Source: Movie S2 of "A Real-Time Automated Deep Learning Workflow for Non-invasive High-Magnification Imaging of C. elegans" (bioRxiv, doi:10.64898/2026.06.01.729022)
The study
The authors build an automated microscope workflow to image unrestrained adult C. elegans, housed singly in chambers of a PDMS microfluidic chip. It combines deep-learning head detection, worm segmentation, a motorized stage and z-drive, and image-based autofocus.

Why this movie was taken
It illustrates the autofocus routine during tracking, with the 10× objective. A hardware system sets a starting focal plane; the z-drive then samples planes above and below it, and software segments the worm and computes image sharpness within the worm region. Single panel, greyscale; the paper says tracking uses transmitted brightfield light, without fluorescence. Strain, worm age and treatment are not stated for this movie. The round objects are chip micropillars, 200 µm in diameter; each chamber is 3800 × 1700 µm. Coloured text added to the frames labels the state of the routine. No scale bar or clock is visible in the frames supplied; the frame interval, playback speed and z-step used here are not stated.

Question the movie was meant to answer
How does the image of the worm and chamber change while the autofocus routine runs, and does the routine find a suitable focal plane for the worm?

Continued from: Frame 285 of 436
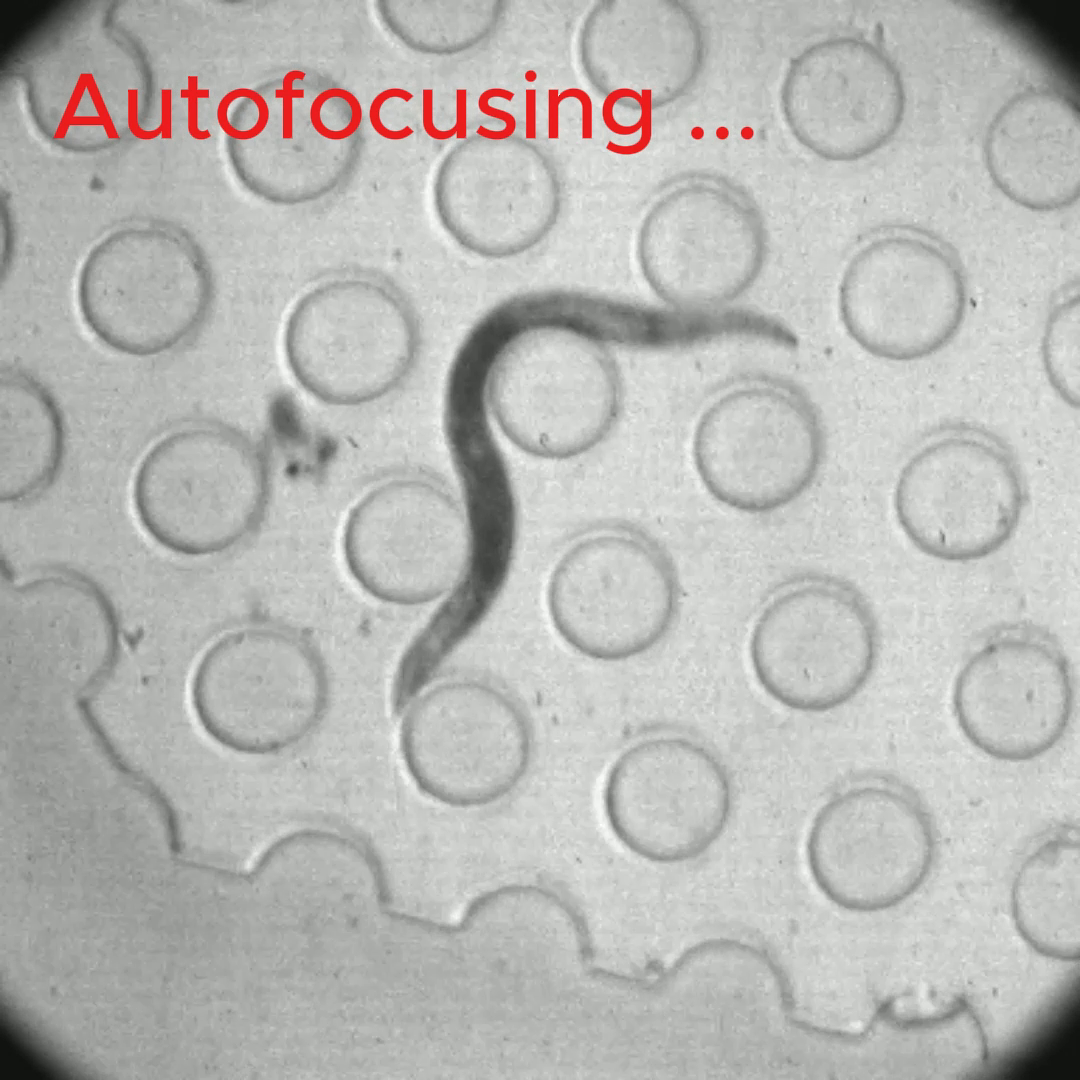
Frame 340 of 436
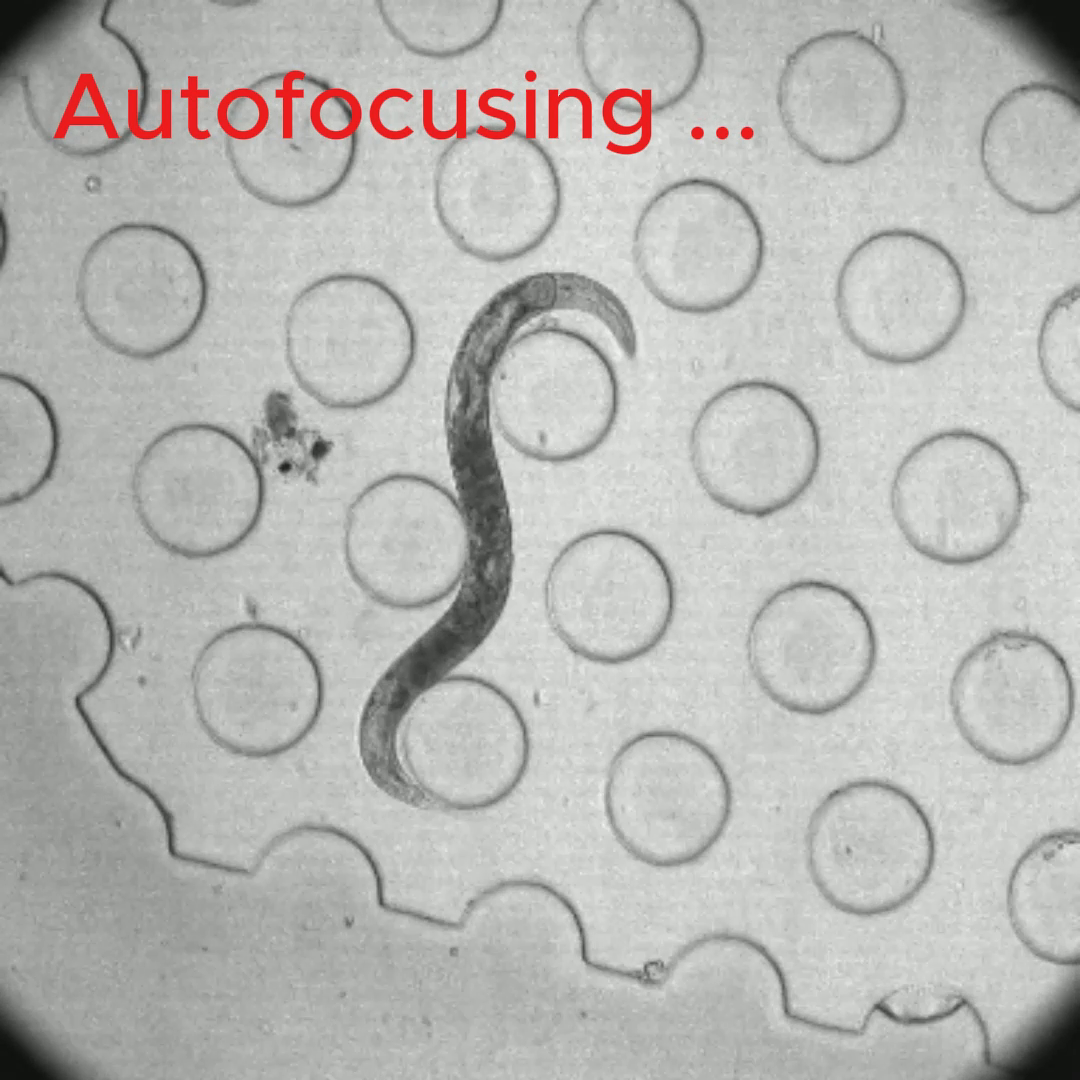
The worm slides lengthwise away from its free end, reversing the earlier crawl while the pillars stay fixed. The opposite end advances about 200 µm and wraps under the lower post, mostly midway through the interval, and the midbody follows through nearly unchanged bends. Meanwhile the free end swings up almost in line with the body, then hooks sharply back over its pillar, probably through alternating muscle contraction.

Focus improves markedly: posts become nearly single, crisp rings and the worm's interior resolves. A sharp line crosses the body roughly 170–180 µm from the free tip, with pale tissue ahead of it and a darker, rounded block directly behind. This fits the rear of the pharynx abutting the front of the intestine; a young adult pharynx is about 130 µm long, excluding the mouth cavity, in a worm nearer 0.9 mm [PMC4856095]. The free end is therefore probably the head, its sweeping foraging and this slide a reversal.

The mottled midbody is probably granule-rich gut, perhaps with gonad or embryos. The routine is still running, but this plane is the most suitable yet.

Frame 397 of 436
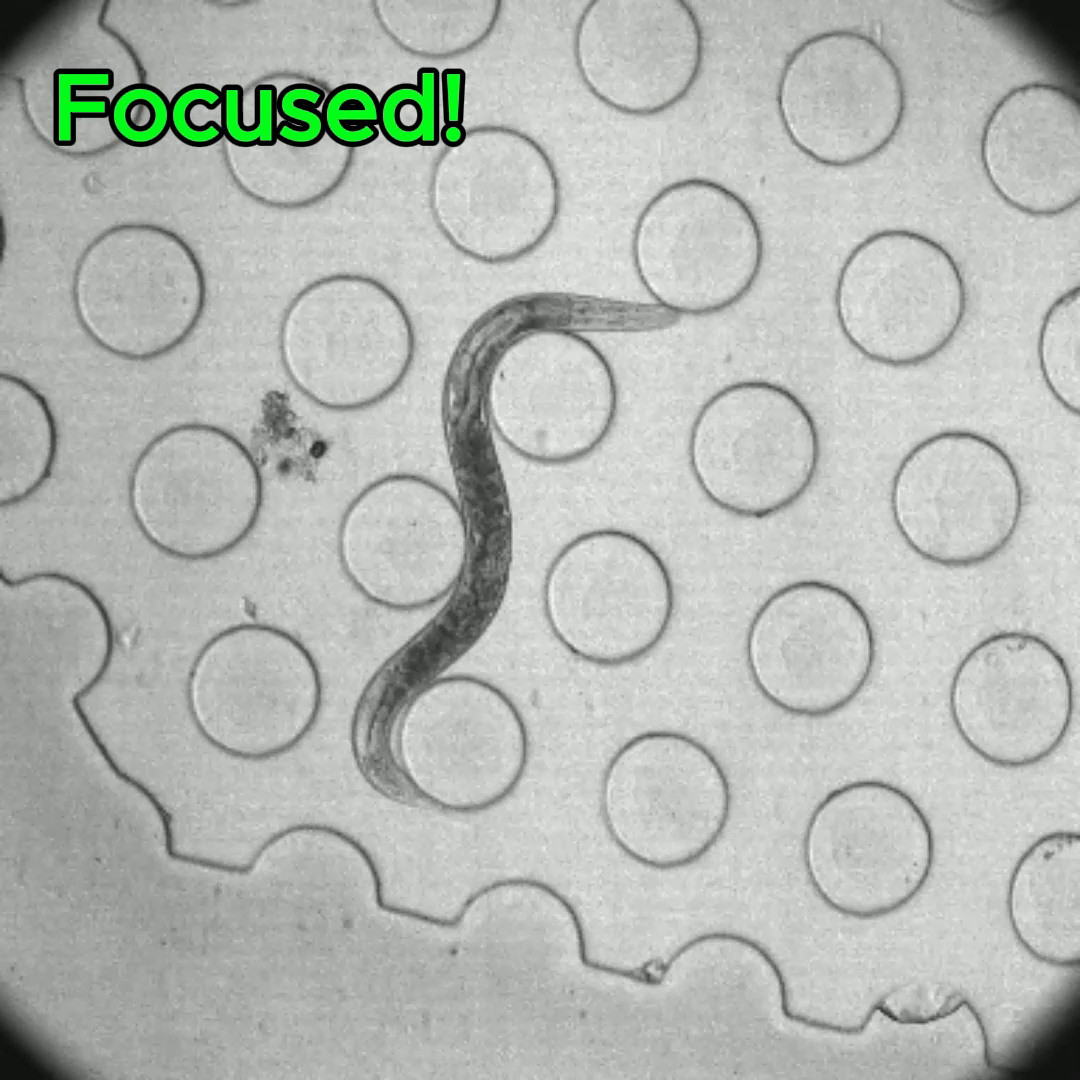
The worm probes with its head and creeps a short way along its path in each direction. The head hooks tightly over its pillar, swings out, hooks back, then reaches the neighbouring post; that last outward swing carries the tip about 200 µm. Dorsal and ventral head and neck muscles probably shorten in alternation, as in foraging. Meanwhile the reversal gives way to a head-first creep of roughly 60–100 µm, which draws the tail partly out from beneath the lower post. After the head comes alongside the neighbouring post, the body eases back by about 50 µm. Touch at the nose could contribute to that retreat, but one small shift cannot show it.

Focus is not approached steadily. The posts and gut texture sharpen around frame 357, blur again briefly around 369–374, as expected if a poorer plane is sampled, then recover; the routine reports focus at frame 379. By the end the post rings are crisper than at the start of this interval. Fine lengthwise lines run through the pale head, probably the pharynx and its lumen, ending about 170 µm from the tip where darker gut begins, which supports the head assignment. The accepted plane therefore suits the worm, although some sharpening continues after focus is reported.

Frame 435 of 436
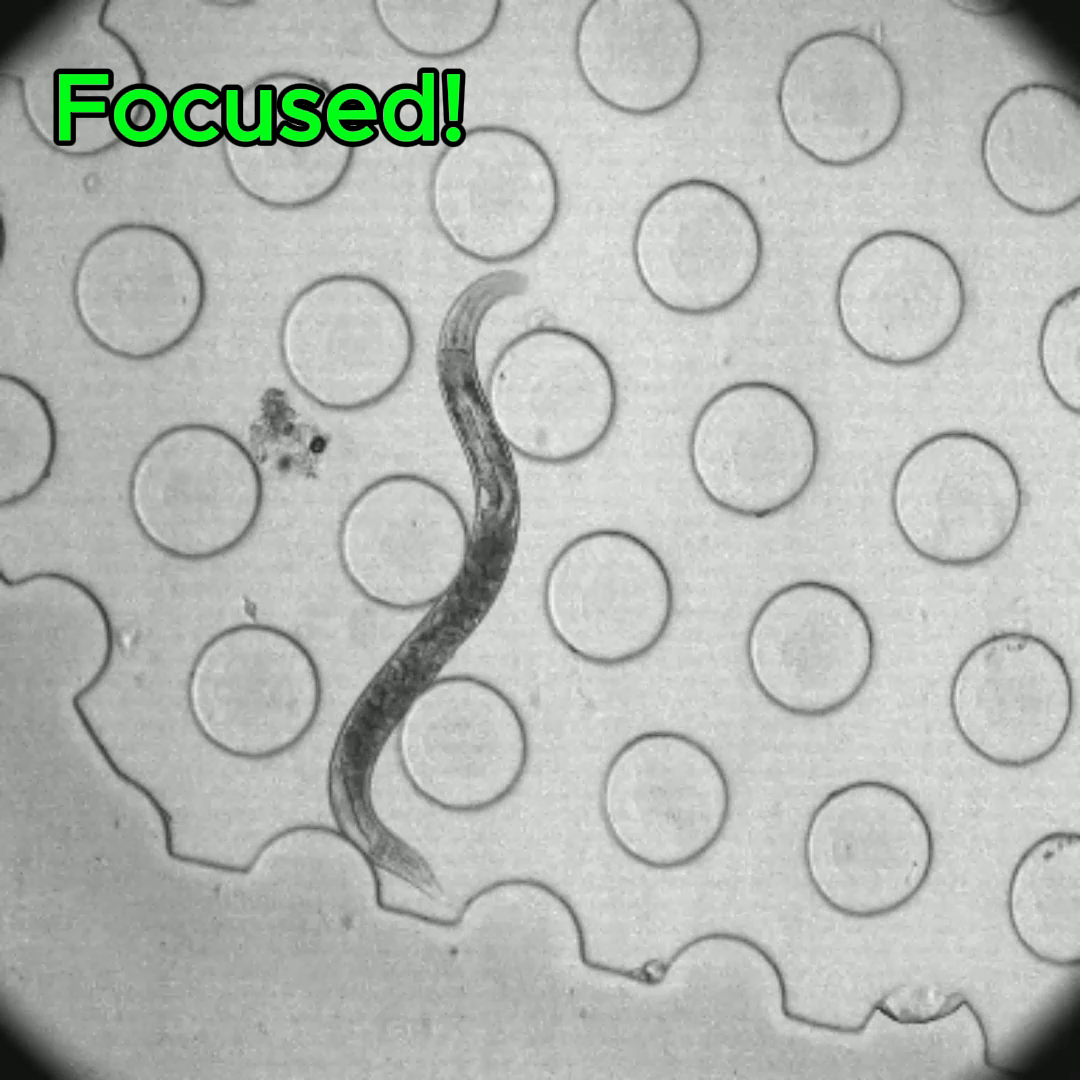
The worm reverses: its whole body slides tail-first by roughly 150–200 µm, mostly in the first half of the interval. The pharynx–gut boundary passes back around its fixed post while the tail unwraps from the lower pillar and extends to the chamber edge, where the slide nearly stops. The midbody follows its existing curve, as bends driven toward the head can push an animal backward against posts. The head leaves the post it had reached, straightens, then hooks partly back. In other work, nose touch triggers reversals mainly through the ASH sensory neurons, with smaller roles for FLP and OLQ [PMC2729924]; that fits here, but a spontaneous reversal is equally possible.

The pharynx's rear margin is now distinct about 170 µm from the tip, ahead of granular gut with a paler central streak, probably lumen, and the opposite end tapers finely. Both support the head assignment. The posts stay uniformly crisp and the body edges equally sharp while the worm slides, so the accepted plane continues to serve the moving animal.

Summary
The subject is a single C. elegans, about 1.2 mm long, unrestrained among pillars. Its opposing body-wall muscles probably bend it against the posts for thrust. No time scale is given, so times are frame numbers. No worm is identifiable at frame 1. From frame 3 it appears as a soft, S-shaped silhouette, and its end swings off and back around a post (frames 10–21). With the head identified later, its behaviour reads as repeated head sweeps, probably foraging, mixed with short slides: tail-first from about 66 to 100, head-first through 171, tail-first around 312–328, a small head-first creep to about 379, and tail-first again by 435. Its midbody mostly stays threaded between the same posts, so it travels little. As the focal plane changes, the body outline sharpens by 229–285, and internal anatomy emerges by 340. "Focused!" first appears at 379. At 435 the pale pharynx, granular gut and tapering tail are distinct.

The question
The movie answers it largely, but only partly for optimality. Pillars change from broad, blurred rings (frames 1, 13) through clearer, doubled outlines (121, 229) to crisp single rings (397–435), whose contrast is two to three times that at 250. The worm changes from a dark silhouette to an animal with visible pharynx, gut and tail, so the routine does find a usable plane while the animal moves. Improvement is slow until about 170, then faster, and not steady near the end: the image sharpens at 357, blurs at 369–374, recovers at 375 and is accepted at 379. This fits sampling of a poorer plane before return to a better one. Ring contrast rises further by 397 and then holds as the worm backs up. With no z-position or sharpness score shown, the best plane cannot be verified. Head movement and tilt also alter sharpness, and one run says nothing about reliability.

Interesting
1. The worm probes and switches direction while barely leaving one path between posts. This could be a dwelling-like state, or confinement by the pillars. I am confident of the pattern, not its cause. Timed tracking with and without pillars, and with and without food, would separate these.

2. The head comes alongside a post after 379; the animal eases back about 50 µm by 397 and a further 150–200 µm by 435. Nose touch may have triggered this, since in other work it evokes reversals mainly through ASH [PMC2729924]; confidence is low, because the earlier reversal at 312–328 shows no clear trigger. Testing would compare reversal rates after contact with rates at other times, in wild type and touch-defective mutants, with calcium imaging of ASH.

3. The midbody is mottled with paler patches, but no row of embryos is clearly resolved. One outlined oval, about 40 µm across, moves with the midbody and could be an embryo. The animal may be a young adult with few eggs, past egg production or sterile, or gut granules may hide its eggs. Confidence is low at 10×. Higher-magnification DIC and egg counts, with age and strain known, would decide.

